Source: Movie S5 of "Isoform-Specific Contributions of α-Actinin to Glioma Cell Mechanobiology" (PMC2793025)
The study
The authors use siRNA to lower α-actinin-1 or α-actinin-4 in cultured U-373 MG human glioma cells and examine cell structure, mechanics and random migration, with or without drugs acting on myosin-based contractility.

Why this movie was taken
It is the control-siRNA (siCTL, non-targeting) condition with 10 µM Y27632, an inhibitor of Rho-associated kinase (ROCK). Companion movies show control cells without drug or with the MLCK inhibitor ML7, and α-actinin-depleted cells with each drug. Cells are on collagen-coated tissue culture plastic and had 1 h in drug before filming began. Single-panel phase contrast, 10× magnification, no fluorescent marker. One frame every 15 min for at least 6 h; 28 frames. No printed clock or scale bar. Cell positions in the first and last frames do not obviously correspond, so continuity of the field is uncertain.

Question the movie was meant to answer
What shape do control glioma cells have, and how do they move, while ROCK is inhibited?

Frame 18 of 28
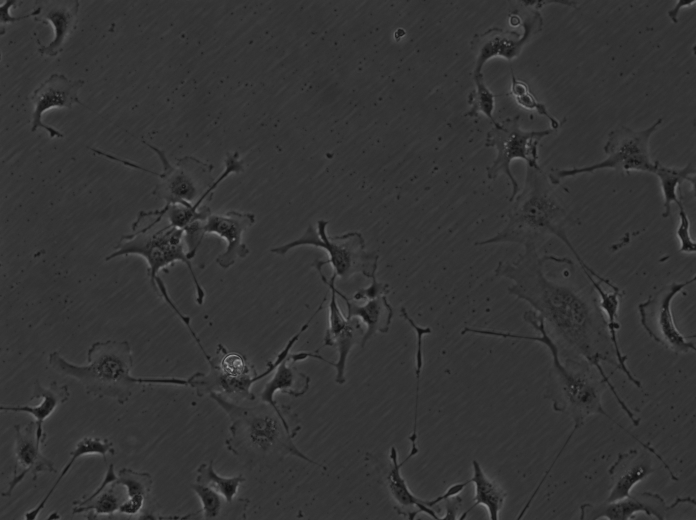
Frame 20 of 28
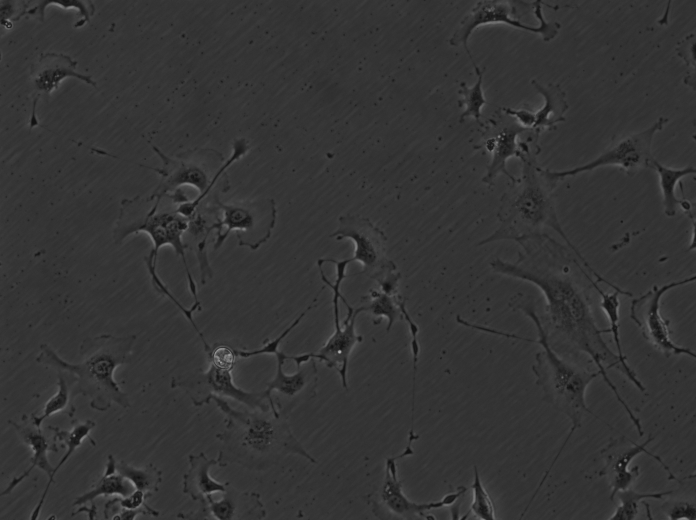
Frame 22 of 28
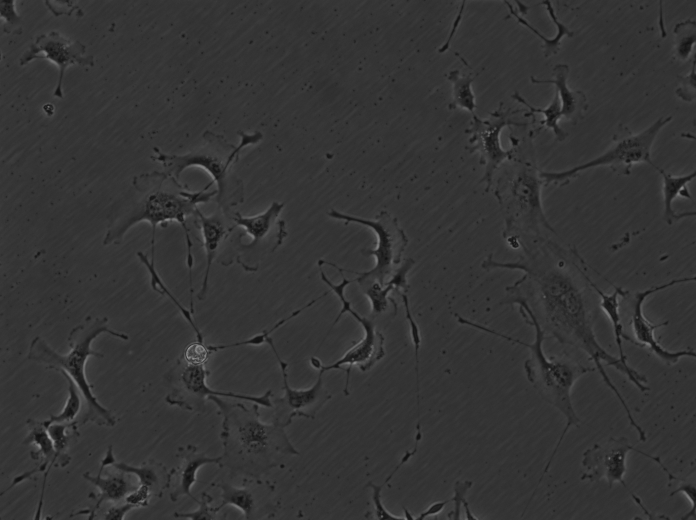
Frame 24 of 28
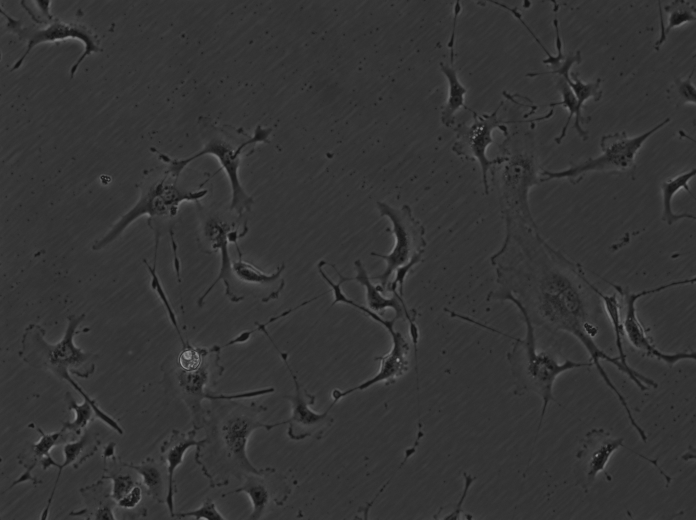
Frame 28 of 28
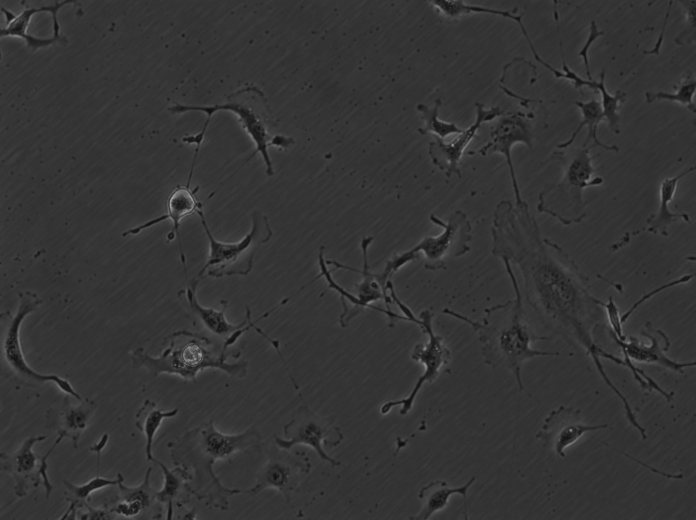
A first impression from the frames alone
Stretched arms turn into beaded strands and a three-armed junction that persists after cell bodies have moved away. Seen: arms thin, develop discrete spindle-shaped swellings, and a junction with several beaded arms stays in much the same place through frames 23-28 while neighbouring bodies move off. By frames 27-28 no cell body is clearly continuous with its host-side end. Known: membrane tubes can pearl when tension is high relative to cortical support, and retraction fibres can carry beads and migrasomes. Inference: with ROCK inhibited, long-lived adhesions and a soft actin core may let arms pearl and be shed as stable cytoplasmic pieces. The companion control and ML7 movies showed no such network in the frames compared, which makes a ROCK-specific effect plausible but unproven.

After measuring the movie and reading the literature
Stretched cell tails thin into beaded threads
In three of three movies with the enzyme ROCK blocked, crawling glioma cells left long thin tails, some beaded and some broken off, but a beaded broken-off tail was also seen once in one of three movies without that drug.

Limits first: the decisive tests (washout, repeat fields, blinded per-cell counts, fast imaging with markers) cannot be run on these files, so cause and mechanism are untested.

What is seen: with ROCK inhibited, glioma cells crawl away from long arms. From about frame 17 these arms thin and keep spindle-shaped swellings, giving beaded threads between cells. Focus and field are steady by then, and the threads trace back to living arms, so they are neither debris nor collagen. Swellings on one junction arm stand 5-14 background SD dark, nearly even in spacing at frame 22 and uneven later; the same test is weak on the lower arm.

The single three-armed junction forms where the blistered cell's arm meets a neighbour and the central group. It lasts to frame 28 while drifting about 18 px. The lower cell walks away and the thread lengthens beyond a bead that stays a roughly constant distance from the junction. The first reader overstated one point: the lower arm still joins its cell at frames 26-27, and the host-side end lies against the host's ruffling edge. One thread breaks and leaves two small beads; another bubbles, shortens and disappears at the host within about an hour.

Other movies: long thin tails occur in 3 of 3 Y27632 movies. Of three movies without Y27632, one has a clear beaded detached tail: a control cell in ML7 abandons it and it collapses to a vesicle. An untreated cell has a short knobbed tail. So beading is not unique to ROCK inhibition; long, numerous tails are what go with the drug, by unblinded counting in one field each. An automatic count did not separate the conditions and missed visible threads, so it was dropped.

The best explanation is ordinary: the rear fails to retract, anchored tails are drawn out, and cytoplasm remains as swellings. Membrane pearling is possible but unmeasured. Migrasomes are less likely for the large beads, since lowering ROCK1 reduces them in another cell type.

The source paper already reports long trailing processes in this movie, and Figure 5 plots only speed. Related papers report longer tumour microtubes and nanotubes with Y-27632. What is left is a small descriptive addition: beads, one junction and the fates of a few pieces.

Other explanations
1. Tension-driven pearling of a softened arm, about 30% as cause of beading (compatible with tail stretching). For: spacing of 17-19 px in one arm at frame 22. Against: one arm, uneven spacing later, thread width near the resolution limit, onset between frames.
2. Migrasomes on retraction fibres, under 10% for the large swellings. Against: they are spindle-shaped and start as arm thickenings; ROCK1 knockdown or the ROCK inhibitor SAR407899 lowers migrasome number in NRK cells (PMC7400516). No TSPAN4 marker here, so tiny dots on the thinnest threads could still be migrasomes.
3. Tunnelling nanotubes or tumour microtubes, about 15%. For: threads bridge cells, and Y-27632 lengthens such structures in other cells. Against: these arise as drawn-out tails or old contacts and several end free; no height or cargo data.
4. Collagen fibres or debris, under 3%. Against: traced from live arms; they lengthen, bubble and shorten.
5. Degeneration or drug toxicity, about 10% as contributor. For: a bubbly tip at frame 26 and one rounded cell at frame 28. Against: hosts keep ruffling and migrating.
6. Cell density, focus or field choice, about 15% as contributor to the difference in counts. For: one field per condition, and the main movie is crowded. Against: the sparse Y27632 movies have tails while the denser siACTN4+ML7 does not; focus is stable during the event.

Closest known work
Nearest: PMC2793025 (source, passages read): same movie; long trailing processes under ROCK inhibition. Left over: beads, one branched junction and the fates of a few detached pieces.
PMC9103681 (passages read): Y-27632 gives ultra-long, abnormal tumour microtubes in patient-derived glioblastoma spheres, and it states that active ROCK coordinates trailing-edge detachment. Differs: 3D Matrigel, 96 h, static cell bodies.
PMC11426248 (passages read): Y-27632 increases number and length of nanotubes in ARPE19 cells, some branched. Differs: epithelial cells, mitochondrial transfer; no bead result in passages read.
PMC7400516 (passages read): ROCK1 knockdown or inhibitor lowers migrasomes per length of retraction fibre; opposes a migrasome reading.
PMC9950420 (search opening only): retraction-fibre swellings begin by membrane tension and are stabilised by tetraspanin 4.
Searches for pearling, shed fragments and beaded tails under ROCK or myosin II inhibition showed no direct match; this was a limited title and abstract search, not proof of absence.

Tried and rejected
An automatic thin-ridge length measure did not cleanly support the drug effect: per body area it gave siCTL+Y27 4.7, siACTN4+Y27 3.7, siCTL+ML7 3.6, siCTL 3.0, siACTN1+Y27 2.5, siACTN4+ML7 1.5. It marked lamellipodial edges and missed plainly visible threads, so it failed its positive control and was dropped; the tally that replaced it is by eye and unblinded. Straight-line peak detection on the lower arm is unreliable in frames 24-28. Phase correlation in early drug-movie frames reflects refocusing. Rejected claims: that ML7 lacks beaded strands; that pieces are generally stable; that the host-side end is clearly orphaned. Not opened: siACTN1 without drug, siACTN4 without drug, siACTN1+ML7 (limit reached).

